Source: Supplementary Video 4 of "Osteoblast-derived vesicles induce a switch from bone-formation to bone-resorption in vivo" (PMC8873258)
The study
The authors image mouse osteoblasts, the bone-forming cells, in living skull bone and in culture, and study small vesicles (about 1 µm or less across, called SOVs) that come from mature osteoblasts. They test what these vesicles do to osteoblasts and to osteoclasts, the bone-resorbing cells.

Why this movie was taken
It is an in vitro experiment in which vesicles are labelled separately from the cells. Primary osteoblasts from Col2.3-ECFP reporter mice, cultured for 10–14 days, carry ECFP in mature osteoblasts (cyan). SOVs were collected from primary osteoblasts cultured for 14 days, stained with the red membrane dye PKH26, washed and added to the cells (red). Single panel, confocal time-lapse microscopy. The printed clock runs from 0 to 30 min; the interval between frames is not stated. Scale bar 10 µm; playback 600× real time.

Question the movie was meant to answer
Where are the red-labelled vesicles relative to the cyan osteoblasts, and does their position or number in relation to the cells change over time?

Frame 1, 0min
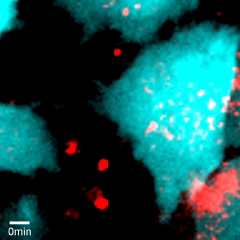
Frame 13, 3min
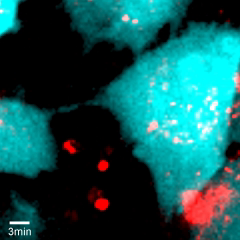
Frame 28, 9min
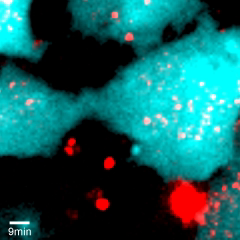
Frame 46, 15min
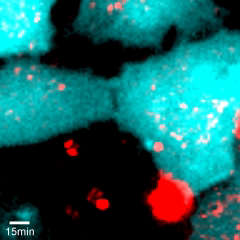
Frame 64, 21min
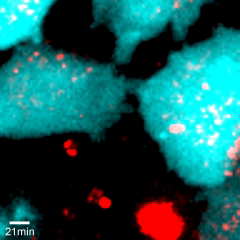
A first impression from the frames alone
A gap PKH26 body travels straight to a pre-existing ECFP-bright bump and is taken inside the outline. Seen: the ECFP-bright bump is present at the margin by 9 min, before the body reaches the cell. It stays in place to 12 min while a roughly 5 µm PKH26 body goes from about 15 µm away to directly beside it, and by 15 min the body is inside the outline. Other gap bodies barely move. Because the bump precedes the body, it could be a capture site, such as the retracted, thickened base of a process carrying the body inward, and not a product of uptake. At 6 min short processes already project from this stretch of margin. Inference: the cell may reach out and haul large vesicle clusters at a specialised site, instead of waiting for chance contact. Identity between 9 and 12 min is assumed from size and from the disappearance of the original body.

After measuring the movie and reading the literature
Dyed clump captured beside a lasting cyan spot
In one event, a red-dyed clump crossed a gap to a bone-forming cell and ended within its outline next to a bright cyan spot that had appeared one image earlier; whether the cell pulled it in, or the spot had any part in it, is untested.

What cannot be shown comes first. These files have no actin or membrane reporter, depth or fast sampling, so pulling and internalisation cannot be tested. Contact before departure, which a hauling process needs, was looked for in the main movie and not seen: 0 of 1.

What is seen is one event. The video is 11 images, 3 min apart by its clock. A red body stays still for three images, steps 3 um toward the cell by 9 min, lies at its margin at 12 min and within its outline at 15 min. Its old site empties and neighbours stay put. Its red signal drops 26% on arrival, which counts somewhat against identity. Similar cyan over the body and beside it means it may lie on the cell rather than in it.

The cyan bump is real and not bleed-through, but it precedes contact by just one image; at 0-6 min that margin is only unevenly convex. It remains a discrete, red-free punctum to 30 min and ends 8.8 um from the body. That suits an ECFP-rich vesicle or compacted fragment better than a retracting process base. Its identity is untested.

The other PKH movie gives mixed evidence. A body there waits 12 min, is touched by a cyan process at 15 min and has left by 21 min, when a similar body lies inside the outline; no bump precedes this. But a body of matching size is at the cell edge again at 24 min, so entry is not established. Contact is thus seen for 1 of 2 followed bodies, the bump for 1 of 2, and both together for 0 of 2. Being near a cell was not enough in the main movie: 0 of 10 near body-images left their site.

The paper already shows this event as Supplementary Fig. S1b, with arrowheads on the body; the bump is visible and unremarked. The figure spaces the images 5 min apart and its bar makes distances about 2.5 times smaller, so absolute sizes and speeds are uncertain.

The nearest paper opened reports filopodial contact then exosome engulfment in cancer cells; a zebrafish osteoclast reaching for osteoblast particles is also on film. Serum-quenched PKH26 can form non-vesicular particles. What remains new is one unexplained cyan punctum beside one captured body. Capture by an unseen process (about 40%) is only slightly ahead of drift and chance contact (about 33%).

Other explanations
1. Bump is a specialised capture site or retracted base of a hauling process (about 8%). For: appears in the interval of first motion and the body lands beside it (1 event). Against: persists to 30 min as a discrete red-free object that separates to 8.8 um; absent before the Video 5 contact (0 of 1).
2. Body detached, drifted and met the cell by chance, bump coincidental (about 33%). For: left without visible contact, path unseen for 3 min, bump precedes by one image only. Against: 6 min stationary, neighbours still, first step toward the cell (angle imprecise, 1 event).
3. Carried in or on an unlabelled cell in the 'empty' gap (about 12%). For: PKH granules cluster and move where no cyan cell is seen in Video 5; Fig. 1g,h show texture between cyan cells. Against: nothing seen directly here.
4. A different body arrived (about 7%). For: 26% lower red, smaller area. Against: site emptied, one candidate.
Overlay in z without uptake is compatible with all of these and unresolved.
5. Bleed-through or compression creating the bump: rejected (red 0-7; other red bodies green 2-6).

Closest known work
Nearest opened: PMC7190671: migrating HT1080 cells touch exosome deposits with filopodia, move to them and engulf them; contact-to-uptake median 6 min, range 1-20. Same: contact then uptake in minutes. Differs: cancer cells, genetic label, cell moves to deposit, no bump described. It cites Heusermann 2016 (exosomes and filopodia), not opened.
PMC8873258 (opened): source; same body and capture in Fig. S1b.
PMC7181839 (opened): zebrafish osteoclast extends a protrusion to osteoblast-derived particles and engulfs them. Differs: osteoclast recipient.
PMC3791455 (opened): macrophage filopodia and lamellipodia taking up bacteria; notes filopodial retraction alone did not lift them.
PMC11257967 (opened): review of protrusions in EV transfer.
PMC12087298 (opened): PKH26 quenched in protein-containing buffer forms non-vesicular dye particles; relevant to cargo identity.
Left as new: only the lasting PKH-free ECFP punctum beside the captured body, 1 event, cause unknown.

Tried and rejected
Drift and repeated frames (timing corrected); bleed-through. Tether search in log-scaled green: none at 9 min, although dim cyan streaks and spurs elsewhere are detected; clipped blacks limit it. Bump base rate: in Video 4 this object scores 49-84 and all others 32 or below; in Video 5 the highest is a free gap speck (77), others 33 or below. The detector missed the bump at 12 and 18 min because of adjacent red, and gave many edge hits in ECFP-only Video 3, so no base rate there. Contact versus departure count, added at review: Video 4 contact 0 body-images, near (2-10 px) 0 of 10 left, far 3 of 18 left; Video 5 contact 3 of 6, near 2 of 4, far 10 of 48. Body-images are not independent, some 'contact' ones lie at other cell edges, and the granule cluster inflates 'far', so no statistic is claimed. My earlier use of Video 5 as a clean second capture was withdrawn after this count.

